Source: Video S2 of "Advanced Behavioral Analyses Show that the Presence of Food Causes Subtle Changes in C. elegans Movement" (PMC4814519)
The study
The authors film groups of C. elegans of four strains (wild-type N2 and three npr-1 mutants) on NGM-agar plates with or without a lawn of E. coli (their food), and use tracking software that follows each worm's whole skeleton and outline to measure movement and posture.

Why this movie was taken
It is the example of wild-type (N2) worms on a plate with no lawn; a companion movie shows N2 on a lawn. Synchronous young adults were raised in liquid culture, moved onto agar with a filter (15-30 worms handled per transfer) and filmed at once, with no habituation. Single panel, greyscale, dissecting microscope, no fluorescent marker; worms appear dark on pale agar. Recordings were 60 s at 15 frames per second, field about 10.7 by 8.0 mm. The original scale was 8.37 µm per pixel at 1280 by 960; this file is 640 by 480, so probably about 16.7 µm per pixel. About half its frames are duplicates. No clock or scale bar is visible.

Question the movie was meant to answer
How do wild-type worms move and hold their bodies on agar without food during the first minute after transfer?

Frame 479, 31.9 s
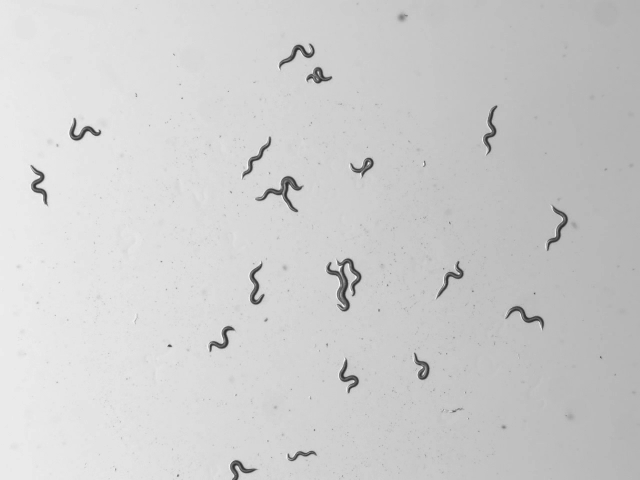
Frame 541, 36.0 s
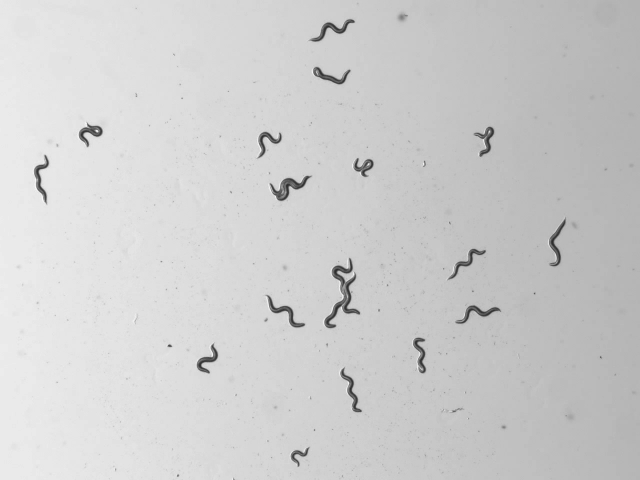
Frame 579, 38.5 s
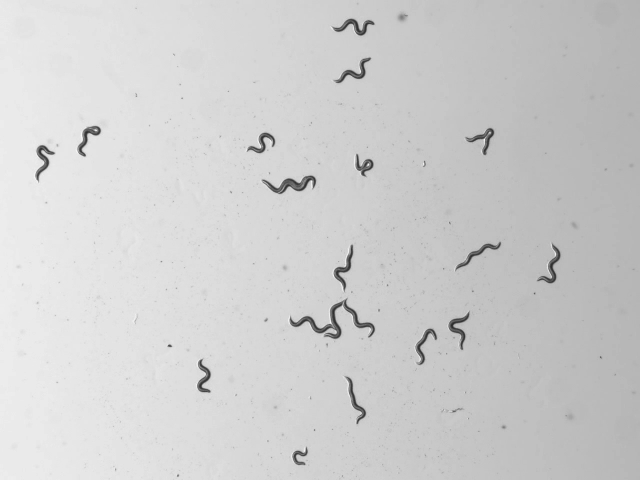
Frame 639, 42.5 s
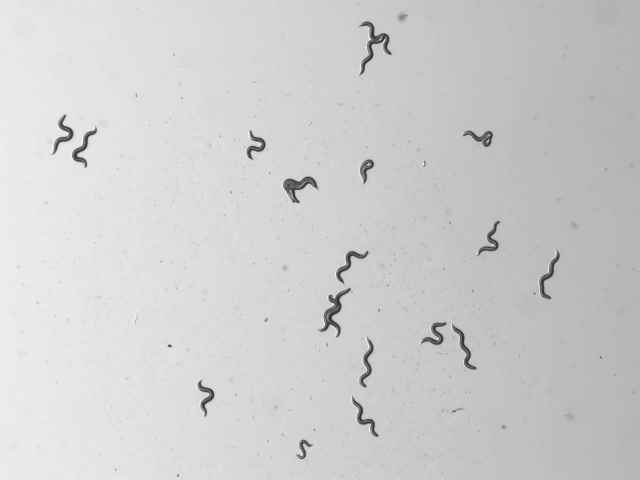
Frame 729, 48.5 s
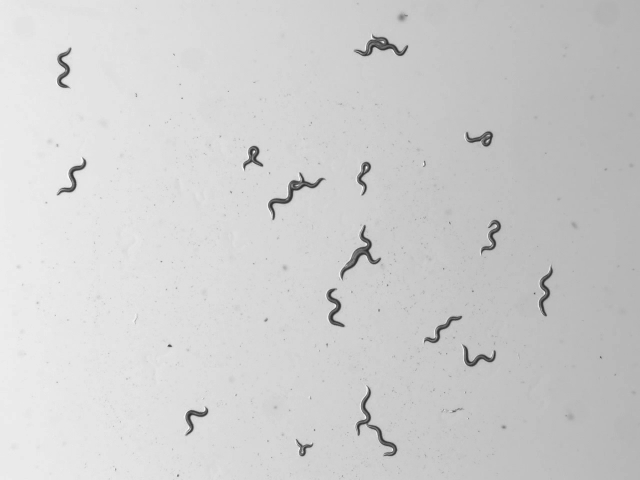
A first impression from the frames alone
One loop held about 22 s at the leading end while the free end keeps bending. The worm hooks its leading end at about 29 s, closes a loop by 29.5 s and keeps it until about 51.5 s. Meanwhile the free part changes shape, crossing the loop at 36.0-39.4 s and bending differently at 41.1, 44.5 and 48.0 s. Other turns in the same field finish in seconds, and ordinary omega turns are also brief. One body region holding a bend while another keeps moving suggests either sustained one-sided drive in the anterior or surface-film adhesion where the body crosses itself, which the propulsive wave cannot break. The two explanations predict different curvature patterns. The worm then straightens and resumes shallow bends, so damage is unlikely.

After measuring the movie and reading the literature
Slow worm threads its body through one loop
One worm on bare agar seems to hold a loop for about 22 seconds, but the loop stays in one place on the plate while the worm slides slowly through it, head first, backs up partway and leaves tail last; why it is so slow is untested.

A worm crawling on agar makes its body follow its head, so a bend can stand still on the plate while the body slides through it. A bend held by muscle should instead stay at one place on the body.

First, what is not settled. Why this worm is slow is untested. It crawled at 112-164 um/s about 2-3 s before the loop, but slid at only 43-45 um/s through it and 27 um/s while its head lay along its tail. The deciding tests, wetter or drier agar and muscle or neuron imaging, cannot be run on this film. Between 39.5 and 43 s head and tail overlap and I read the posture by eye.

The loop is real (1 event): closed by 29.6 s, hook open about 51.5 s, the longest in the movie, with no splice.

It is not held at the leading end. The bend starts near the head (0.13 of body length), reaches 0.67 by 34.7 s, goes back to 0.44 by 39.3 s, and after the gap runs from 0.55 to 0.89 by 51 s. Its crest stays put on the plate (SD 1.4 px per axis, 133 fitted frames). The head enters, crosses the body and advances; the worm backs up; the head swings down along its own tail and passes it; the pointed tail leaves last.

Adhesion as the whole cause fits poorly: the worm slid both ways, slowed about 1 s before touching itself, and did not speed up on release. As a contributor it stays open. Open worms on the plate also slowed over the minute, 125 to 58 um/s. At 45 um/s an 830 um body takes about 18 s to pass a point and the retreat adds the rest; that arithmetic is inference.

Other loops are mixed: of 11 lasting at least 4.5 s, 3 end tail last, 1 backs out, 7 are unclear or unfinished. So passage of the whole body is claimed for this worm only. Holes occur in 225 of 1253 isolated outlines here and 23 of 1432 on the lawn, one plate each.

The source paper reports omega bending only as percent of frames (2.25 vs 3.99, p = 0.069) and not loop duration. Nearest is PMC5030097, where deep turns pass head to tail; PMC3391229 has loop turns in no-slip trails. What is left is one unusually slow, interrupted instance.

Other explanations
1. Sustained one-sided contraction of the anterior body. Needs a bend fixed on the body; it moves from 0.13 to 0.89. About 3%. Calcium or muscle imaging cannot be done here.

2. Self-adhesion jams the wave. As sole cause about 6%: sliding goes on both ways (-111 to +45 um/s), slowing precedes contact, and there is no speed-up on release. As a contributor to the low speed about 35%: slower than free crawling and than neighbours, slowest when head and tail lie together (27 um/s), and looped outlines turn over less area than open ones (0.102 vs 0.140; 0.090 vs 0.105 per 0.4 s), though overlap itself lowers that measure. The deciding test, wetter vs drier agar, cannot be run here.

3. Loop opens and re-forms, or successive turns. One nearly continuous hole and a fixed crest speak against, but the head changes side at 39-43 s, in the unfitted gap. About 6%.

4. Splice, repeated frames or second worm. Against: checks. Under 1%.

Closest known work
PMC5030097 (passages opened) is nearest: deep self-crossing omega and delta turns as a curvature pulse passing head to tail; frequent off food and declining with time. Same: the pulse. Left as new: one turn of about 22 s with a retreat inside it; I saw no such case in the passages read.

PMC3391229 (passages opened): worms on agar crawl with little slip, so omega and loop turns are stretches of a trail the body follows. Same: loop standing on the plate. Differs: no retreat in the passages.

PMC11057871 (passages opened): mechanical model of omega and delta turns, friction ratio 40 on agar. Does not treat long loops in the passages.

PMC13575794 (passages opened): tracking method with an example of prolonged complex posture, so long coils are already known to occur.

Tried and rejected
My claim that the loop is no slower than the crawl before it was tested by extending the fit back to f391 and failed: 164-112 um/s before, 43-45 in the loop. My first reading, that the worm backed out, was rejected because the pointed tail leaves last. Fits that lost the head (forward past 39.3 s; backward before f593) were discarded and f593-647 left blank. One script failed and was rerun. Automatic apex jumps in a check were fixed in a check. Hole counts miss tight loops and include 2-3 pixel holes. Looped-worm centroid speeds (19-36 um/s) were not used, since a centroid hardly moves when a body slides round a loop. Searches on capillary self-adhesion in nematodes found nothing relevant.

